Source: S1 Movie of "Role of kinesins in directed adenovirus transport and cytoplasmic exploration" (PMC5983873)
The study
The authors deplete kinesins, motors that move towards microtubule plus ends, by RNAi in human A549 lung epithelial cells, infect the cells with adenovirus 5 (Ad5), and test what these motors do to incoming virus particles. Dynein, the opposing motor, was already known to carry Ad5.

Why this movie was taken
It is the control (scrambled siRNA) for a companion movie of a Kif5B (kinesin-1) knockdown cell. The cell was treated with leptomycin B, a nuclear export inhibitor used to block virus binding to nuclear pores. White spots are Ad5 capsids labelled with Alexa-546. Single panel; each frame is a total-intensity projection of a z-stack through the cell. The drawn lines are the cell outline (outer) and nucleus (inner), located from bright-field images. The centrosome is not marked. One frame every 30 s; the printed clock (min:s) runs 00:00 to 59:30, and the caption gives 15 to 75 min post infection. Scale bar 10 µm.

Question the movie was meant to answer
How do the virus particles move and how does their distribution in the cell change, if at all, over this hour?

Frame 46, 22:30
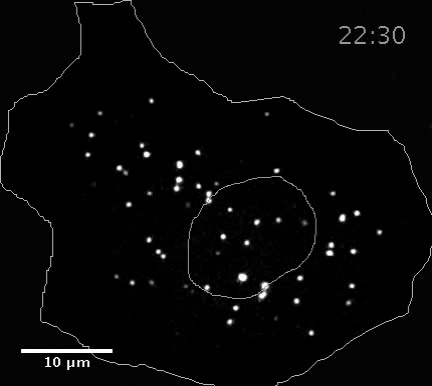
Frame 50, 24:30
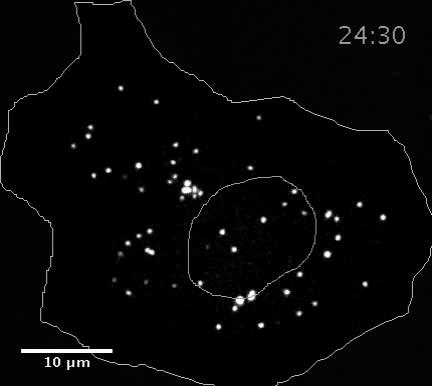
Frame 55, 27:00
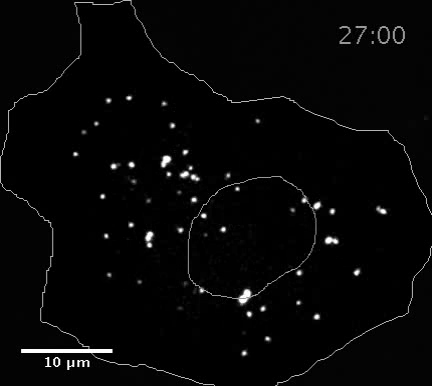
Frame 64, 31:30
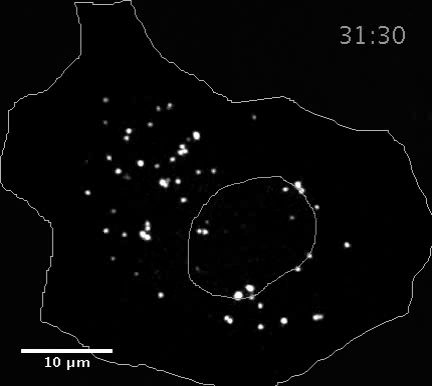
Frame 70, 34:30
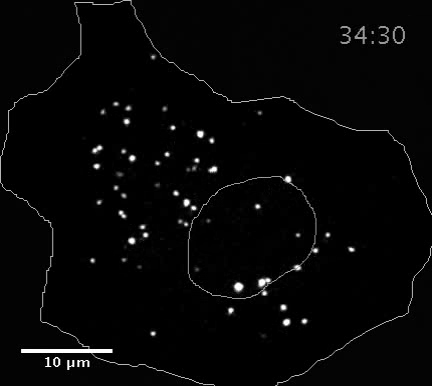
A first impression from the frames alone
One side of the cell empties of capsids and partly refills over tens of minutes. Seen: about seven capsids lie outside the nucleus on the right at 27:00 and only one clearly does at 31:30. The left and upper-left share rises to about two thirds by 34:30. The right side gains capsids again after about 44:30, with some reaching the edge. Inference: the cell-wide balance may change slowly through an off-centre or reorganising microtubule array, or a signal acting on many capsids. Independent switching of about sixty particles could also give such an excursion by chance.

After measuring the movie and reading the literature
Viruses drain from one side, then trickle back
In one control cell, adenovirus particles held a nearly steady balance for about 16 minutes, then over about 15 minutes the whole population shifted several micrometres towards the upper left and almost emptied the right side, and then the shift stopped and a few particles wandered back.

The test that would settle the cause cannot be run: no microtubules, centrosome or changing cell outline are recorded, and there is one control movie. What follows is 1 event in 1 control cell; the only other movie, a knockdown cell, lacks it (0 of 1).

Incoming adenovirus shuttles both ways on microtubules. With docking at nuclear pores blocked, the paper describes inward movement, in a minority of control cells, mostly before 30 min post infection, then a steady state with unbiased wandering.

This control cell behaves differently. Until about 31 min post infection the distribution hardly changes: about 14 capsids right of the nucleus, 17-20 left. Over the next 15 min or so the right drops to 2 and the left rises to about 30. Capsid number holds, and intensity lost on the right is balanced elsewhere. The result does not depend on detection threshold. Tracked steps agree: net leftward crossing at all seven lines tested in this period, and little before or after. Individual capsids move only short distances; almost none was followed from one side to the other, so the population shifts like a relay. Afterwards drift is zero and the right recovers to 6-7, about what diffusion gives. The 'refill' needs no special cause.

The first reader left open that independent particles might do this by chance. Unbiased walkers never did (0 of 2000 at each of three step sizes), nor did walkers built from the cell's own track pieces (0 of 1000). A bias fixed in space also failed, predicting a steady decline rather than hold, fall, hold (0 of 1000 at each of two step sizes). So the bias changed with time. It was not purely on and off: a weaker leftward drift is already present early (-0.33 +/- 0.12 px/frame).

The cause is inference. A shifting minus-end focus or a signal to motors fits. Late release from endosomes is disfavoured, as early capsids were just as mobile. Cell-shape change or flow remains the main rival: a dim, nearly fixed spot moved 1-1.5 um left at the same time, although far-left capsids moved the other way.

The paper does not report this. Its Fig 4A strip follows an upper-left box, mainly at 15-25 min, and that box gained capsids without crowding the nuclear envelope. The companion knockdown cell contracts around a fixed centroid; with one cell each, nothing follows about kinesin. Accumulation near the organizing centre under leptomycin B is well known, so I rate this a single-cell case of a known kind, with timing as what is new.

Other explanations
1. Chance from independent unbiased particles: under 1%. 2. Constant bias to a fixed off-centre centrosome: about 10%; predicts steady drift, not hold-fall-hold, but the weak early bias leaves some room. 3. Constant bias with delayed release of capsids from endosomes: about 7%; predicts low early mobility, but median steps hardly change (4.3, 4.4 then 4.6, 4.7 px; on the right half 4.4 then 5.2, 5.0). 4. Cell-shape change, flow or nuclear movement under an outline drawn once: about 20%. For: a dim, nearly immobile spot shifts left by about 10-15 px in the same period and faint haze falls on the right while persisting on the left (confounded by bleaching and spot halos). Against: not rigid (x<100 moves right +0.94 +/- 0.45, x 316-370 left -1.8 +/- 0.41 px/frame), the spot's shift is about a fifth to a third of the centroid's, and late capsids reach the far right edge again. 5. Focus, bleaching, detection loss: under 2%. 6. Direct coupling between neighbouring capsids: residual correlation only 0.12 below 15 px, 0.03-0.05 at 45-130 px in frames 34-65, exposed to linking error; not claimed.

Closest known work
Nearest opened: PMC5983873 (source). Same: cell type, virus, drug, a minority of control cells with net pericentrosomal movement, and an unbiased wandering phase. New: the timing in this one cell (shift at about 31-48 min p.i., inside the stated steady-state window) and its one-sidedness. PMC8826800 (opened, passages): CRM1 inhibition or enucleation makes Ad5 accumulate stably at the microtubule organizing centre in U2OS; here a loose shift that starts and stops. PMC3185697 (opened, passages): bidirectional Ad motion in HeLa, citing PKA/p38 signalling that favours nucleus-directed motion, a possible cell-wide cause; no one-sided redistribution in the passages read. PMC3185799, PMC7348834: abstracts only, not opened.

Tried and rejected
Bleaching, focus, detection threshold; chance with and without track memory; constant position-dependent bias; delayed mobilisation (disfavoured); rigid translation. Dropped from my first version: that capsids are seen passing right to left across the nucleus (near-zero whole-track transits) and that the early period is unbiased. Dropped: active return flow (late drift is zero within error). Nuclear haze was too faint to show nuclear movement. Literature searches for cell-wide coordinated cargo shifts gave no closer match.

